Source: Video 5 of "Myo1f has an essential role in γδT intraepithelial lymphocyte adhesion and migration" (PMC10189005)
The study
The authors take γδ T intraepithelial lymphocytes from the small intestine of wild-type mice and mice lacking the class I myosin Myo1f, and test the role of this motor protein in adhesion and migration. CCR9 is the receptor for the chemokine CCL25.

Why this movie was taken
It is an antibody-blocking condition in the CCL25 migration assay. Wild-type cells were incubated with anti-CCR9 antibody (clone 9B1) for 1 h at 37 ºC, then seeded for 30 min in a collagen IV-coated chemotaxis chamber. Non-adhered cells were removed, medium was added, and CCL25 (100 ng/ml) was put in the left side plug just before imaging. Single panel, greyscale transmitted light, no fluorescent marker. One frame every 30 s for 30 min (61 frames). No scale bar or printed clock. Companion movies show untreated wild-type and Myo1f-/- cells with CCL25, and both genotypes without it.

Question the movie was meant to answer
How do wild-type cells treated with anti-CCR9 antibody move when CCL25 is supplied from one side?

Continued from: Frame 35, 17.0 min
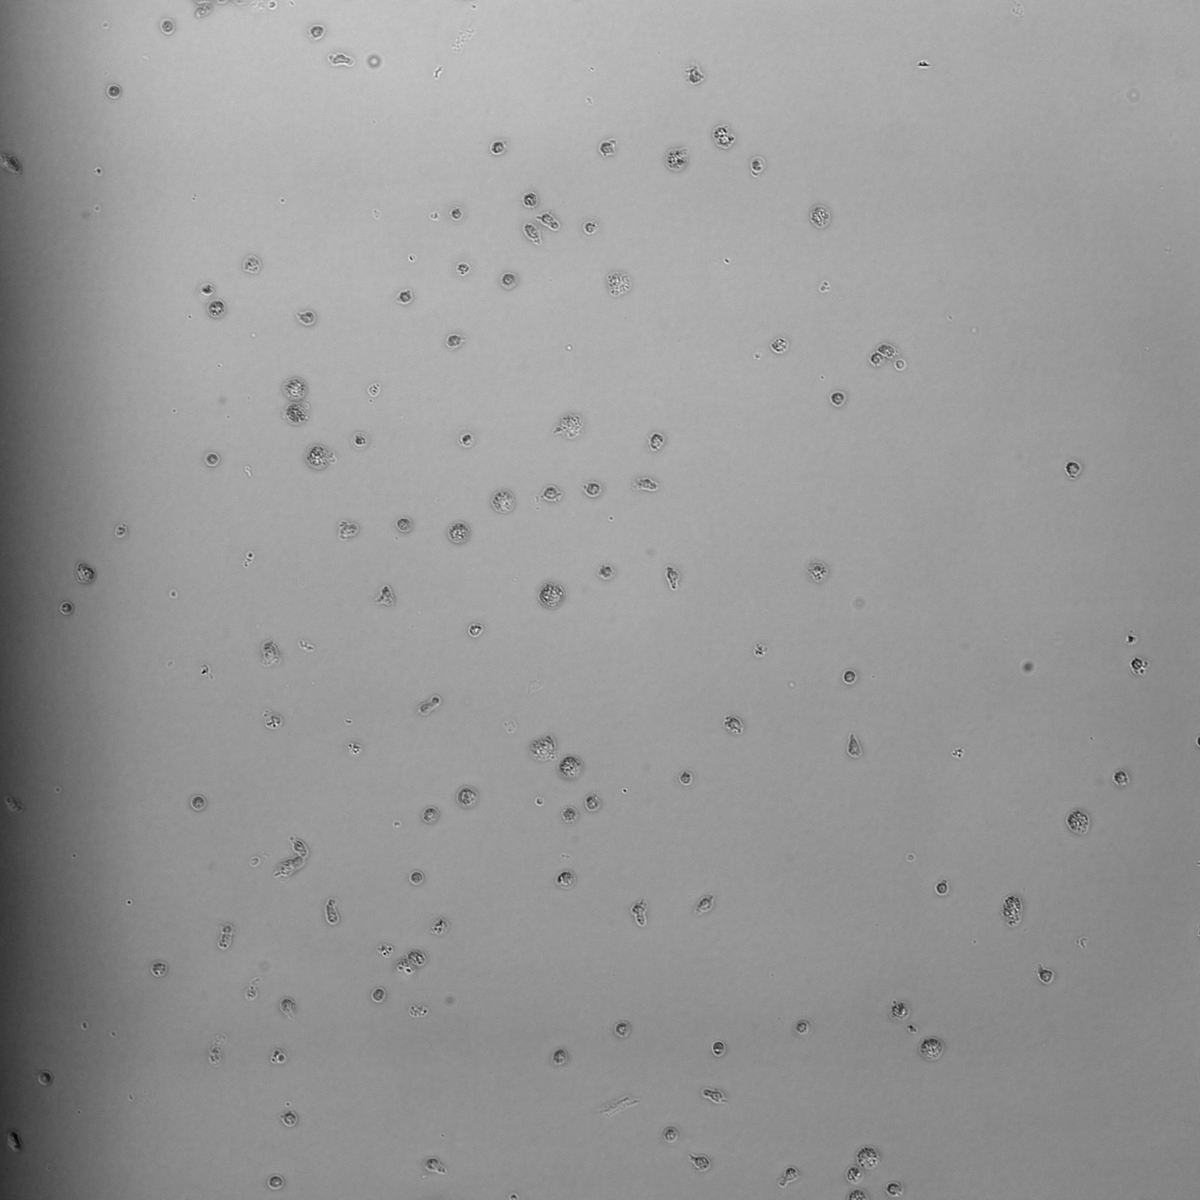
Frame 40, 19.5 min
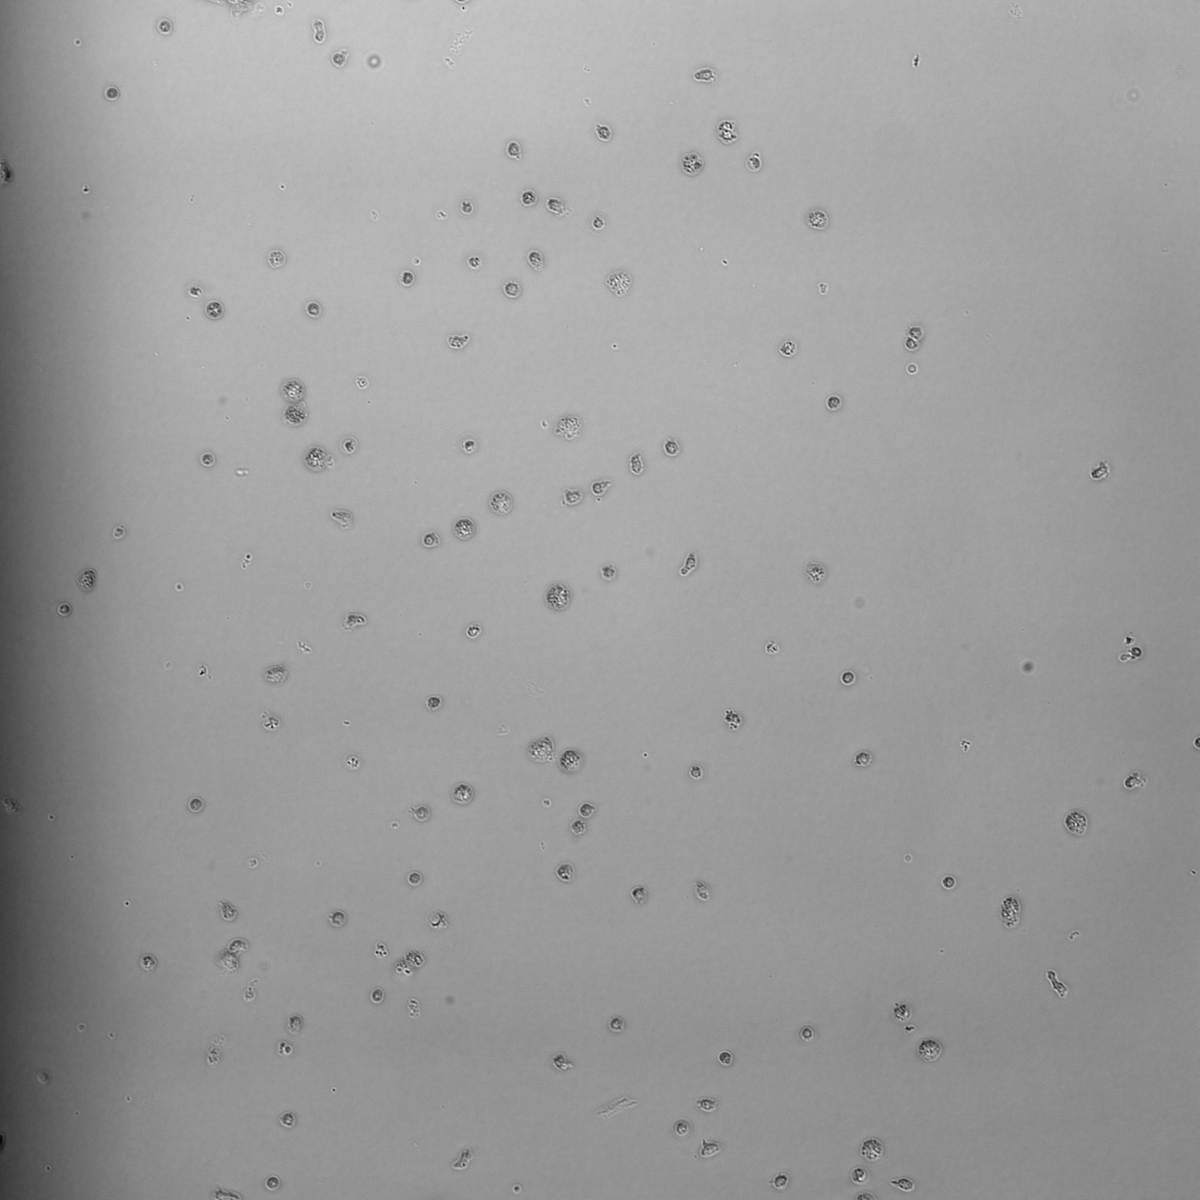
The touching pair in the lower left is now the most persistent mover: it travels about five body widths in 2.5 min, obliquely toward CCL25. Its members stay joined as they shorten from a curved chain into a compact couple. They pass very close to a single lymphocyte but do not carry it along, so their own bond is probably stronger than such chance contacts. A sustained front in the larger cell probably drives this run, but the pair's earlier turns make it weak evidence for chemotaxis.

Another joined pair, right of centre, moves more than one body width away from the source with a small round body still close by. The far-right cell also crawls away, while one left of centre heads obliquely toward CCL25. Two cells in the central row meet and separate within about 2 min, and several elongated cells round up.

Behind these separate runs, loosely held bodies keep shifting away from CCL25: relative to firmly attached ones, 25 of 110 move more than half a body width away and four toward. Round and granular bodies that show no front take part, so this bias probably reflects passive transport rather than migration. The pair's run goes against it and must be active.

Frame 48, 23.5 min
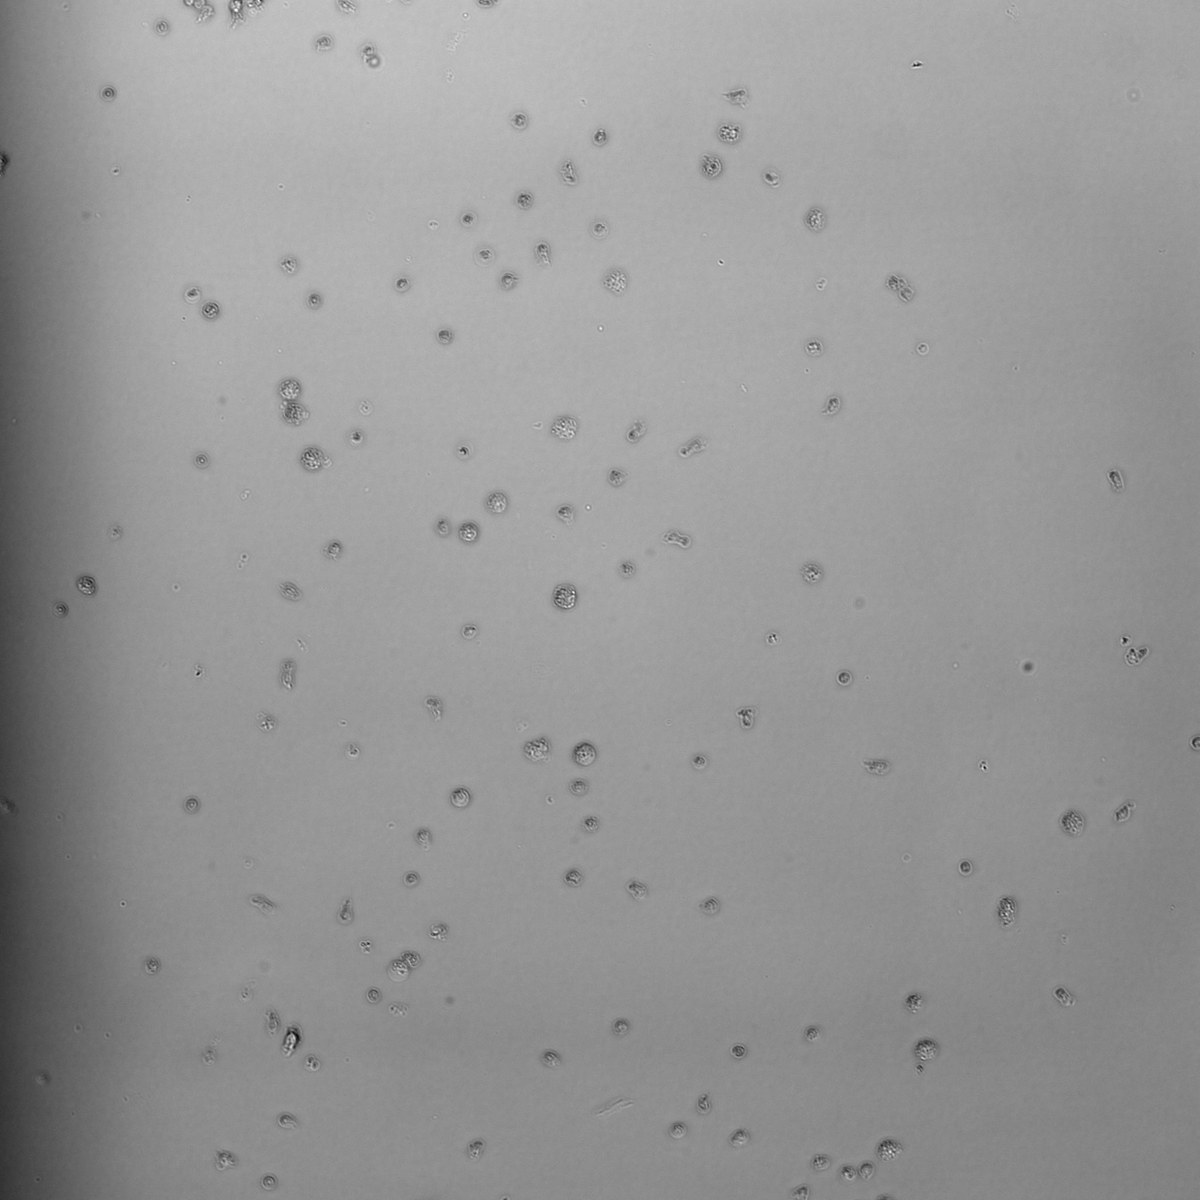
The most persistent mover, the touching pair in the lower left, reverses. The larger cell swings its front round at about 20 min without visible contact with another cell, so a new dominant front rather than a collision probably caused the turn. The two stay together but head obliquely away from CCL25 for four to five body widths. From 22.5 min another lymphocyte presses alongside and then leaves, and the pair ends beside a small granular body. Its earlier run toward the source was therefore probably self-sustained polarity rather than chemotaxis.

Other polarised lymphocytes keep their own headings. One left of centre crawls steadily about three body widths toward CCL25, while its neighbour crosses the axis, stops after some 90 s and mainly reshapes. A tailed cell near the top moves obliquely away, and the joined pair right of centre turns to travel across the axis. A couple below the centre separates, so that adhesion is reversible.

Across the field the slow shift away from CCL25 goes on, 36 bodies against seven, and includes round and granular ones without fronts, so it is probably passive. Motility without directional bias in the crawlers fits CCR9 blockade. A weak gradient also remains possible, since in this chamber type it is still shallow at one hour (PMC3118187), and untreated controls are needed.

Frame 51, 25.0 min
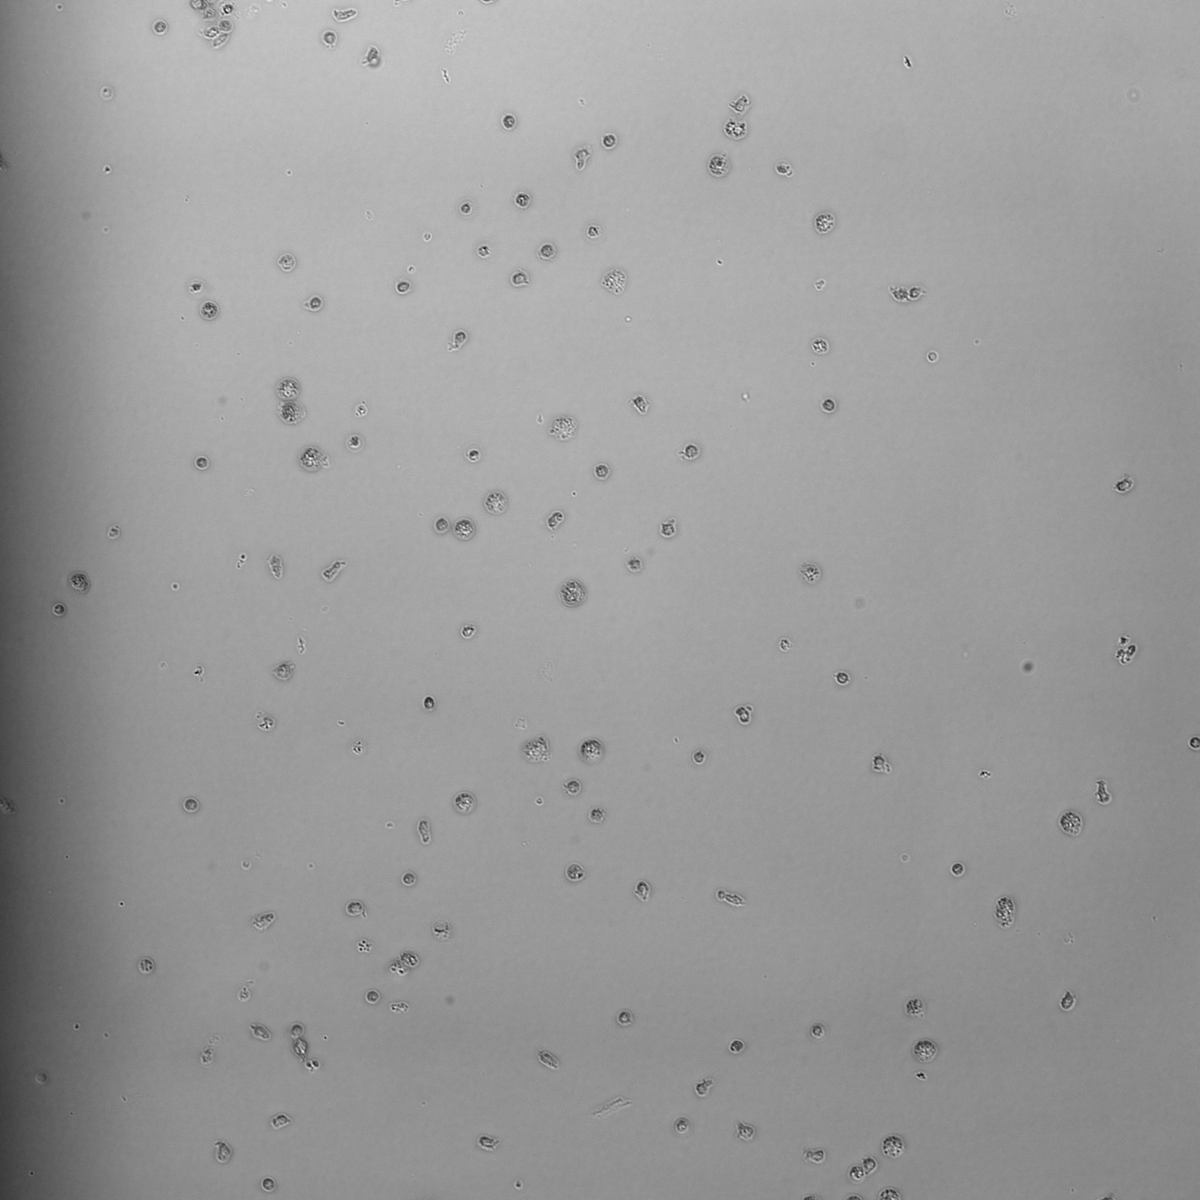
The lymphocytes mostly reorganise and turn over these 90 s rather than travel, with no common bias toward CCL25. Two elongated cells right of centre show the sequence clearly: each swings its long axis by roughly 90° with little displacement, then shortens into a compact body. Probably a new actin-rich front displaces the old one, but contraction rounds the cell before adhesions stabilise the new polarity.

Net moves still point in different directions. Two neighbours left of centre crawl in opposite directions across the CCL25 axis, then lie almost side by side. One cell in the lower centre stretches and moves about one body width away from the source, while one near the large granular cell at far right moves a similar distance toward it.

The lower-left touching pair stalls after its reversal, still joined and crowded against a small body, as an adjacent cell moves clear. Contact with neighbours may block its shared front. The joined pair at upper right rotates but stays attached.

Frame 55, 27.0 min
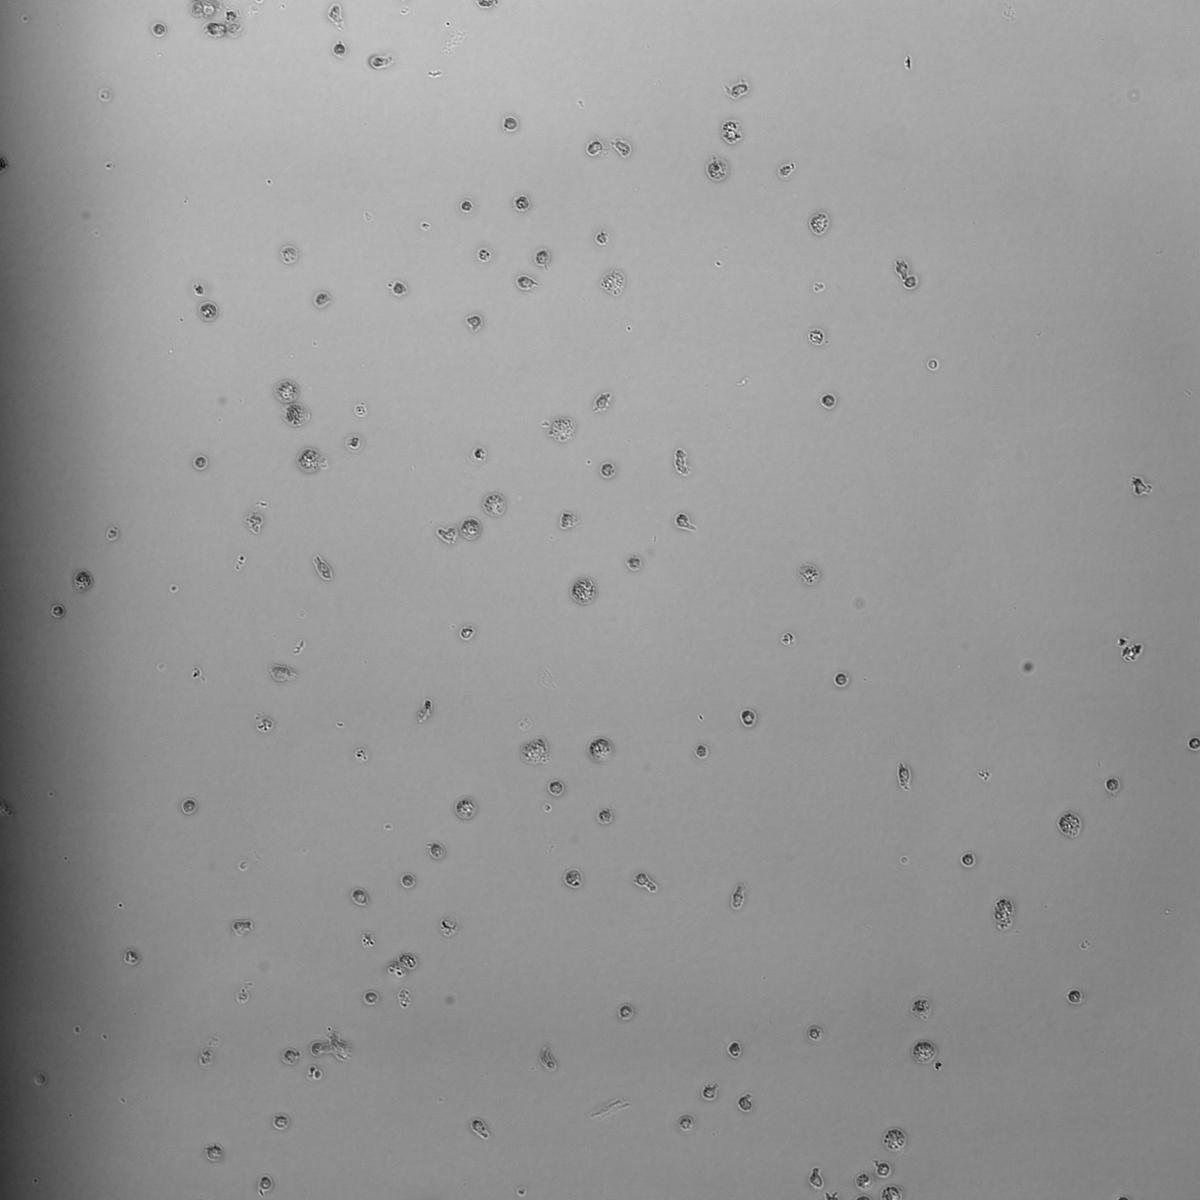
The lymphocytes keep crawling late in the assay, but each sustains its own polarity. Left of centre, one cell travels about two body widths across the CCL25 axis, while its neighbour stays in place: it rounds midway, then re-extends about 90° from its old axis, probably as contraction clears one actin-rich front before another forms. A cell right of centre advances steadily about two body widths toward CCL25, whereas two nearby cells repeatedly stretch and round up. Another cell at lower right elongates and moves away from the source, as does the one at far right.

The lower-left touching pair escapes its stall, turning from across to along the axis and moving about a body width or more away from CCL25 while spreading into branched lobes. Crowding therefore paused its movement only briefly. The joined pair at upper right rotates without separating.

These mixed headings still show motility without evident guidance, consistent with CCR9 blockade, but only the untreated controls can attribute it to the antibody.

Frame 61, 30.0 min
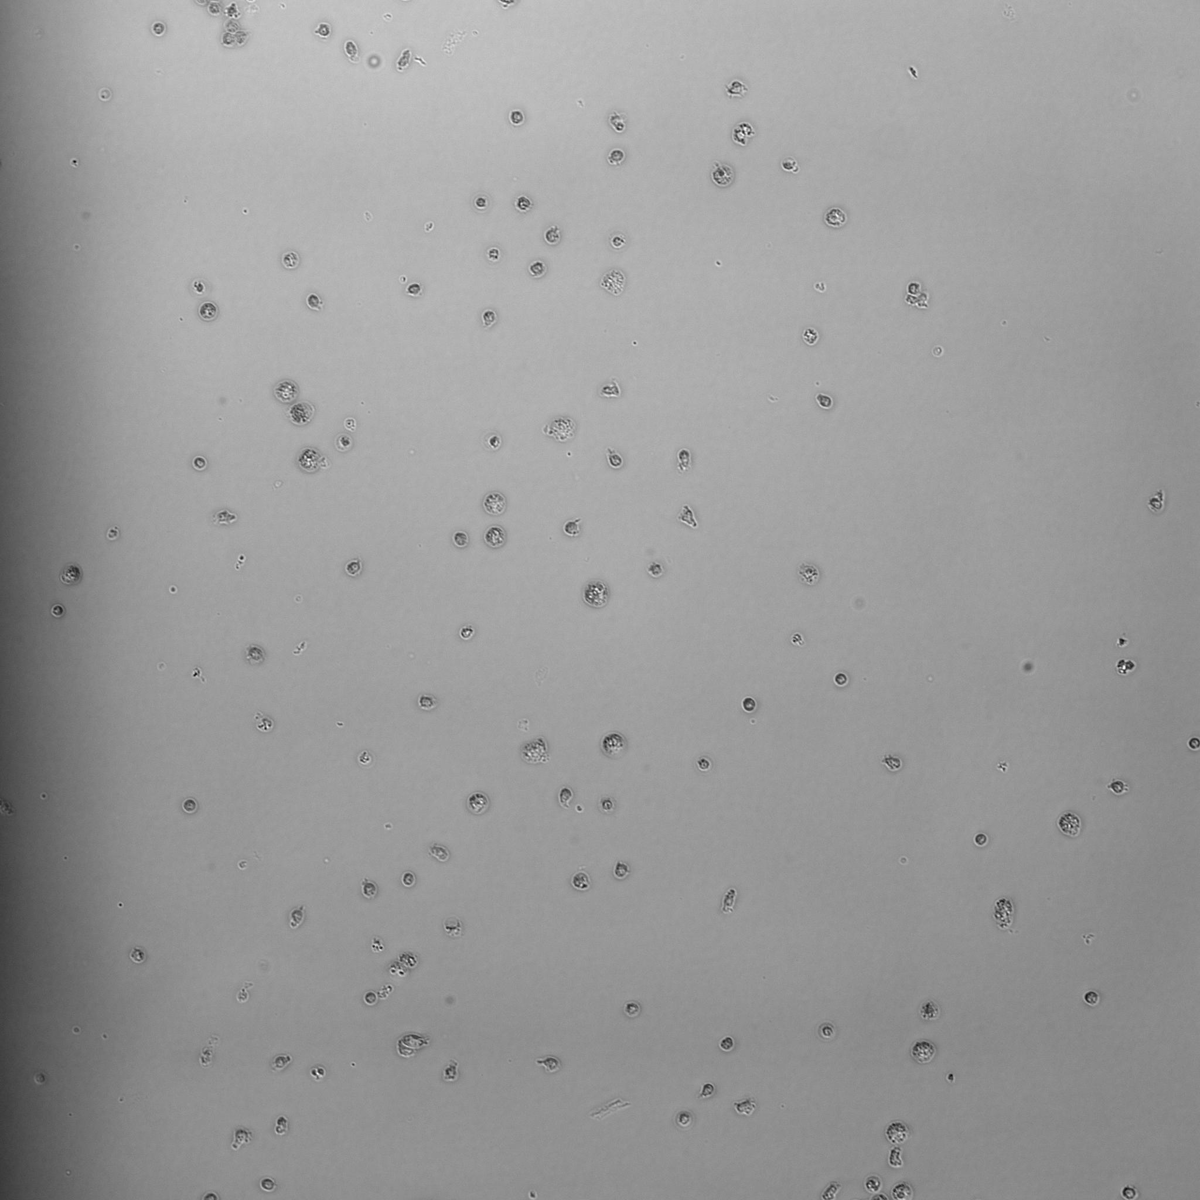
By the end of the assay the lymphocytes are still crawling, so motility has lasted the full 30 min without a shared heading toward CCL25. Left of centre, one cell elongates and moves about 1.5 body widths toward the source, mostly in the last 90 s, while a nearby cell moves a similar distance away and rounds up. Another, in the lower left, crawls about 2.5 body widths away.

The lower-left pair runs roughly four body widths away from CCL25, the larger cell spreading its fan ahead with the compact partner attached behind. At 30.0 min the two overlap as a broad two-lobed body, so the pair is still together. The cell ahead of it is a separate lymphocyte that was already there. Near the top, two neighbours touch, rotate around each other and separate.

Several round cells, some granular, drift up to a body width away without polarising while others stay put: 32 tracked bodies shift more than half a body width away and 11 toward. Weak attachment to moving fluid is likelier than repulsion, so short steps away are poor evidence of crawling. Overall, this fits weakened CCR9 guidance with motility preserved, but the untreated controls must show that CCL25 normally directs these cells.

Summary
Γδ T intraepithelial lymphocytes crawl when actin drives a front and myosin II contracts the rear; CCR9, the G-protein-coupled receptor for CCL25, is on most intraepithelial lymphocytes (PMC8416662). Here a subset stays motile on collagen IV for 30 min despite the antibody. Crawlers elongate, round up and re-extend along new axes, often within 30-90 s (12.5-17.0 min), probably as contraction dismantles one front before another stabilises. Persistent ones move at about one body width per minute. A joined pair, a large fan-bearing cell with a smaller partner behind, runs toward CCL25 at 15.5-19.5 min, turns without collision at about 20 min and then travels away, still joined at 30.0 min.

A second, slower movement underlies this. Firmly attached bodies shift together by about one body width toward the source, which is field drift. Measured against them, 79 of 125 mobile bodies followed for at least 10 min end more than about one body width away from CCL25 and 11 toward it. The shift is steady from 0 to 30 min. Small fragments, round cells and granular cells share it, some granular cells going four to six widths while others never move. A tumbling disc without a front travels seven widths the same way (4.0-12.5 min). Passive transport of loosely held bodies is the likely cause.

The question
The treated cells move but show no sustained shared migration toward CCL25. Clear crawlers disagree: one near the left travels eight widths away (0-12.5 min), another right of centre goes about twelve widths, mainly across the axis and partly toward the source (0-30 min), and the pair reverses. The overall displacement away is not evidence of repulsion, because bodies without a front share it.

The companion movies urge caution. In untreated wild-type cells with CCL25, 102 of 106 mobile bodies shift toward the source, but equally far across the axis, with fragments and large granular cells included. Both genotypes without CCL25, and Myo1f-/- cells with it, shift mainly across. Part of the apparent guidance in that control may therefore be passive too. The answer is partial: motility survives and guidance toward CCL25 is absent here, which fits CCR9 blockade. In this chamber type the gradient is shallow at one hour and steady only after 8-12 h, although cells in other work responded from the start (PMC3118187). An isotype control, a verified gradient and flow-corrected tracks of polarised cells are still needed.

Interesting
1. Cells pass through a rounded state before taking a new axis (12.5-17.0, 25.0-27.0 min). Contraction may reset polarity. The sequence is clear; the mechanism is a guess. Image F-actin and myosin II, then partially inhibit ROCK or myosin II and measure rounding and turning.

2. One pair stays joined for all 30 min, through several turns, whereas other contacts break within minutes. The larger cell seems to tow the smaller. It may be a different cell type, or the two may be held by selective adhesion or incomplete division. Contact is certain, cause is not. Label membranes, nuclei and lineage, and block candidate adhesion molecules.

3. Mobile round bodies jitter with no memory of their last step, as loosely tethered objects would, whereas crawlers keep their direction between frames. Hold on collagen IV may thus separate the two classes. I am confident of the difference, moderately confident of flow. Add tracer beads and a viability dye, equalise reservoir levels, and compare integrin blockade and Myo1f-/- cells.

